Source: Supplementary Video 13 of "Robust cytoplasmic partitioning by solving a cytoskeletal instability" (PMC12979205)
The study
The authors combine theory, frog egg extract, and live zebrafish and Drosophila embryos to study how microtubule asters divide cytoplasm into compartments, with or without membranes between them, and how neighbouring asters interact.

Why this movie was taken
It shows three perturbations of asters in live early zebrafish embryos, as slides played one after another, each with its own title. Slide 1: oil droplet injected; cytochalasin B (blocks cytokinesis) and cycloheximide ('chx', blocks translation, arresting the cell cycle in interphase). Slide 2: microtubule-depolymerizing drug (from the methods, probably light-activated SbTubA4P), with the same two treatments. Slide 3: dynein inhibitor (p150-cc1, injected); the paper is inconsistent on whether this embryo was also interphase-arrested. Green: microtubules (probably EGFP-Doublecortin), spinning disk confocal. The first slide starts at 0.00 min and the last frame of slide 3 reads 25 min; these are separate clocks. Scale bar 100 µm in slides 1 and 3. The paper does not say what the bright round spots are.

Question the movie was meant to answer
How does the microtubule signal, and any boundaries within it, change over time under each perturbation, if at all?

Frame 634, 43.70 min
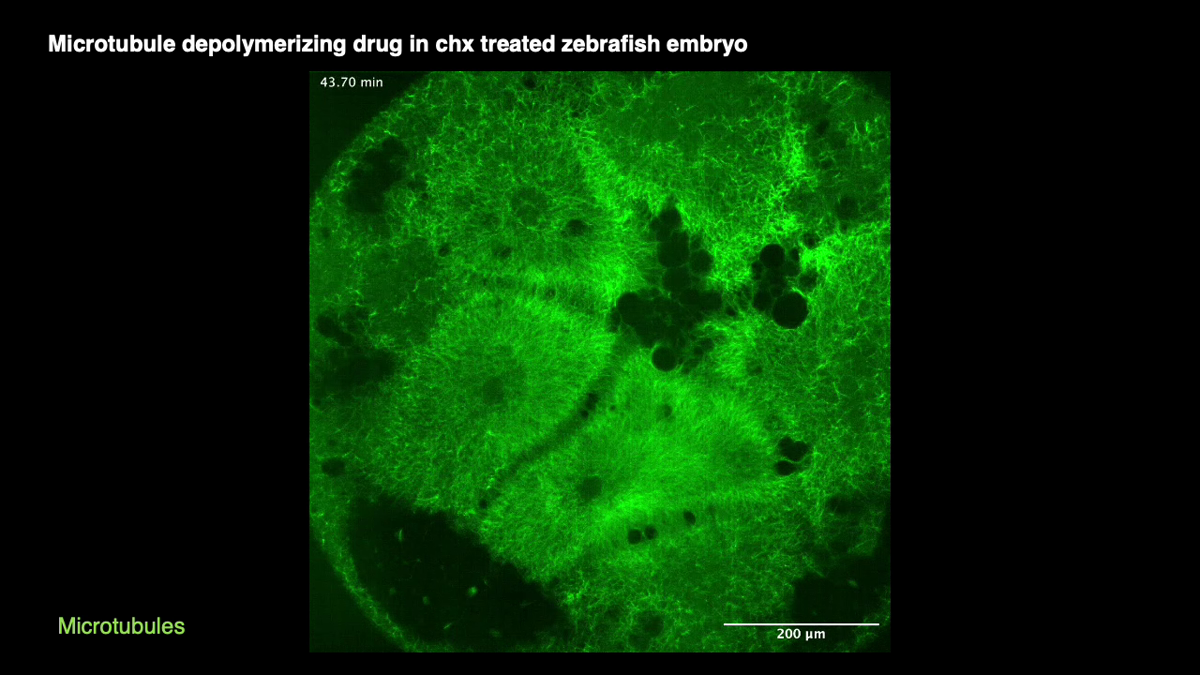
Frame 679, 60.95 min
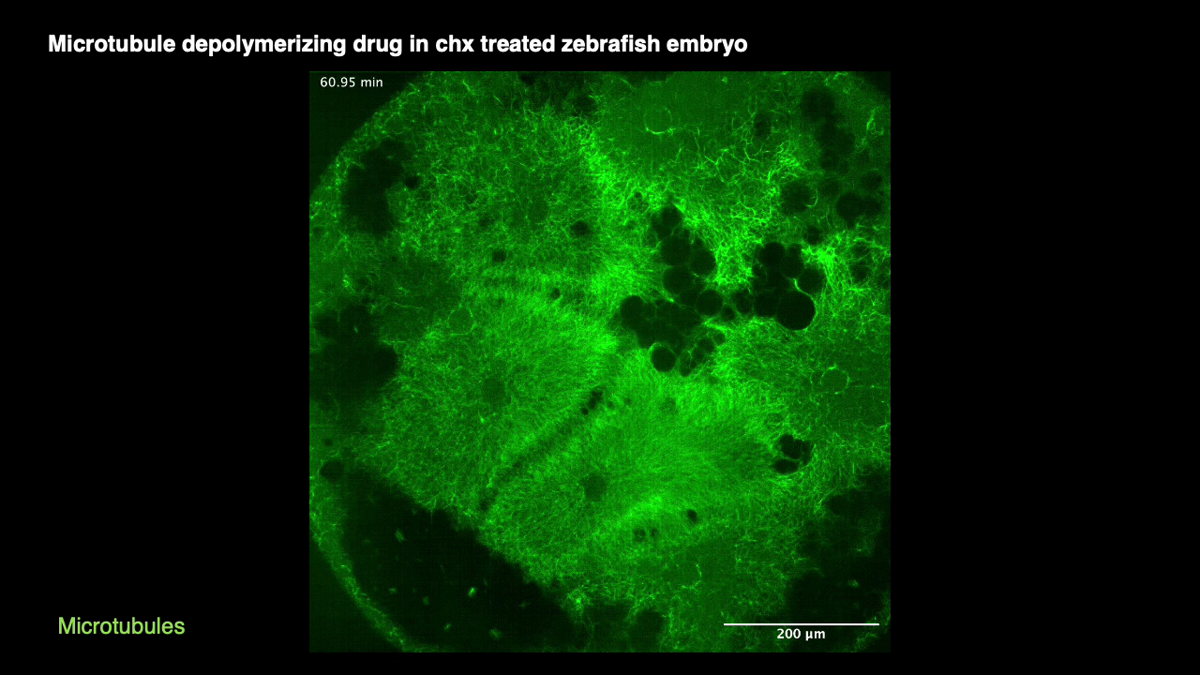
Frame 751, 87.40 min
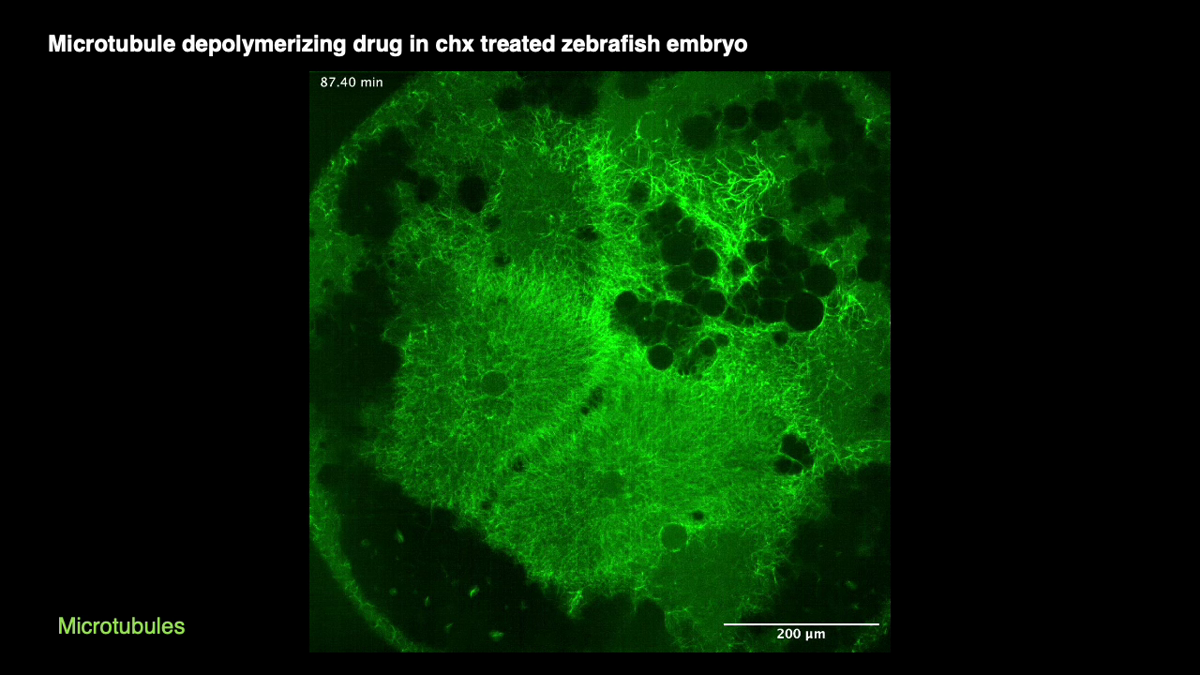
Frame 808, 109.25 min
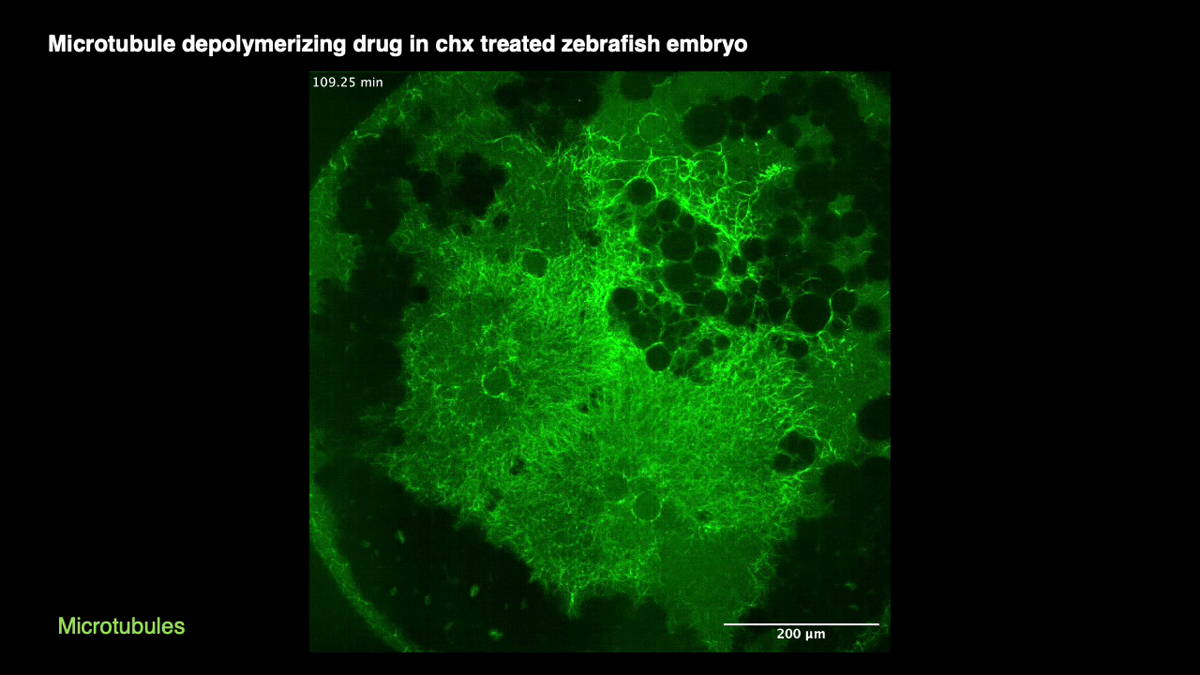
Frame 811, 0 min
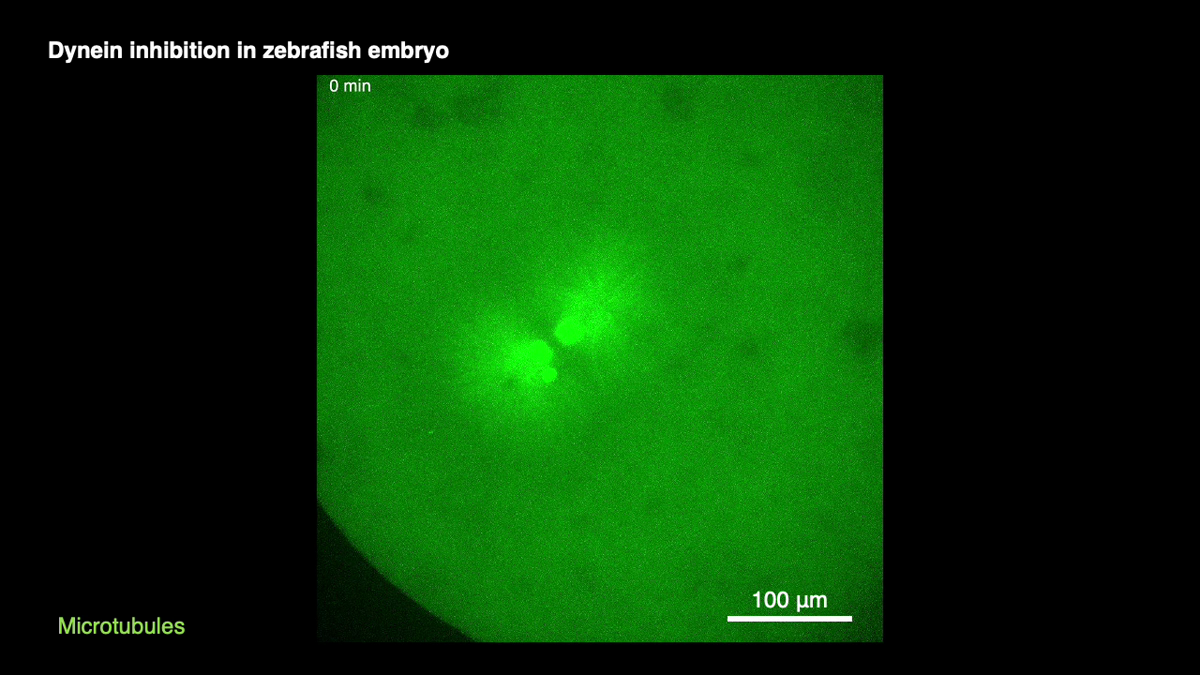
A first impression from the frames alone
Probable nuclei from several losing territories are drawn into the surviving dense asters. Frames: smooth rimmed discs about 34-36 µm wide leave sparse or hazy territories and enter the dense arrays from different directions at roughly 2-3 µm/min; one ends beside the lower aster's own dim centre. The two central nuclei stay about 190-200 µm apart even though their shared boundary also fails. Inference: after invasion, a nucleus without a strong array of its own may become cargo of the neighbour, whereas two equally dense asters hold their centres apart. Dynein is the usual motor for inward nuclear transport, but it is not shown here.

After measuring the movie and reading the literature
Some losing nuclei are drawn into neighbours
In one drug-treated zebrafish embryo, two of five nucleus-like discs outside the two dense microtubule arrays travel well into a neighbouring array and a third reaches its edge, an event the source paper already reports as relocation of nuclei after aster invasion.

Two tests that the claim needs cannot be run on this movie: no marker shows that the discs are nuclei, and dynein was not blocked in this drug condition. A third, a count over the whole field, narrows the claim. In this one embryo I find at least five rimmed discs outside the two dense asters. Two travel well into a dense array, one reaches only the edge, and two do not enter. One of these two stays in its hazy territory to the last frame; the other goes out of view.

The left disc covers 114 µm at 3.0 µm/min and fades 60 µm from the upper aster's centre. The bottom disc dwells, then moves at 2.4 µm/min and stops beside the lower aster's own disc. The top disc is followed for 9 minutes. Some tracking scores are weak, in frames 631-649 and 691-709. The figure's clock would make all speeds about 23% lower.

The discs resemble the central asters' discs in size and interior level, and differ from yolk and vesicle clusters, so they are very probably nuclei (inference). They are not swept along: inclusions drift at 0.16-0.54 µm/min, local texture at no more than 1.2 µm/min, partly in the opposite direction. A flow close to the bottom disc's speed imposed on the same texture was detected at 6 of 6 sites.

The reader's contrast with the central pair fails. Their separation rises from 174 to 203 µm, and their boundary disappears only in the last frames. In extract, nuclei likewise stay apart during invasion and converge afterwards. In Video 12 one pair of similar-looking asters does bring its nuclei together. The central pair was probably filmed too early (inference).

The main event is in the source paper. Its text reports relocation of nuclei by dynein in zebrafish, Extended Data Fig. 10h puts arrows on two of these discs, and the peer review file reports relocation of nuclei in this very drug condition. Dynein rests on the authors' statement about extract; the inhibition figures I opened show microtubules and lipids, not nuclei in inhibited extract. The nearest outside paper I opened, PMC7759381, shows dynein moving organelles inward in frog extract asters.

What is left is small: speeds, a drift control, and the two discs that do not enter. Whether a moving nucleus is bare cargo or keeps its own centrosomes is open. I score the finding low.

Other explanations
1. Bulk flow: about 4%. Local inclusions and texture do not move along, and flow at nearly this speed would have been detected. Inclusions are not true tracer beads.
2. Yolk, oil or vacuoles: about 5%. Interior level differs from dark inclusions and matches central discs; no marker.
3. Discs move with centrosomes and short microtubules of their own, not as bare cargo: about 35% as a contribution. Rims are bright, and Video 12 shows bright spots beside converging nuclei. No test here separates the two, and both fit dynein.
4. Focus change: probably explains loss of the left disc after frame 712 and of the right disc by frame 706, and may hide inward movement of the right one. It cannot explain about 110 µm of directed travel, nor the upper-right disc, which is still visible and still outside at frame 808.

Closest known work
PMC12979205 (source, opened): same embryo, same event, same explanation. Left as new: speeds, local drift control, and 2 of 5 discs not entering.
PMC7759381 (opened), nearest outside paper: in frog egg extract asters, organelles move inward by dynein; p150-CC1 blocks it. Same direction and motor; the cargo is ER, mitochondria and acidic organelles, not nuclei of an invaded aster.
PMC3698173 (not opened; abstract opening only): dynein cargo transport in centring of embryonic centrosomes and pronuclei; not relocation after invasion.
PMC10627822 (not opened; abstract opening only): dynein-dependent spacing between asters in enucleated C. elegans embryos.

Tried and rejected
Bulk flow: tested with inclusions, texture correlation and an imposed-flow control; not supported. Yolk or vesicle identity: not supported by brightness. Equal asters holding apart: not supported. 'All losing nuclei are drawn in': rejected, 2 of 5 discs do not enter. A first boundary-contrast window slid onto the central disc and was replaced. Dynein-inhibited slide 3 has no comparable discs, so it is no test. Could not be run: DNA or envelope identity, centrosome content, dynein block with this drug.

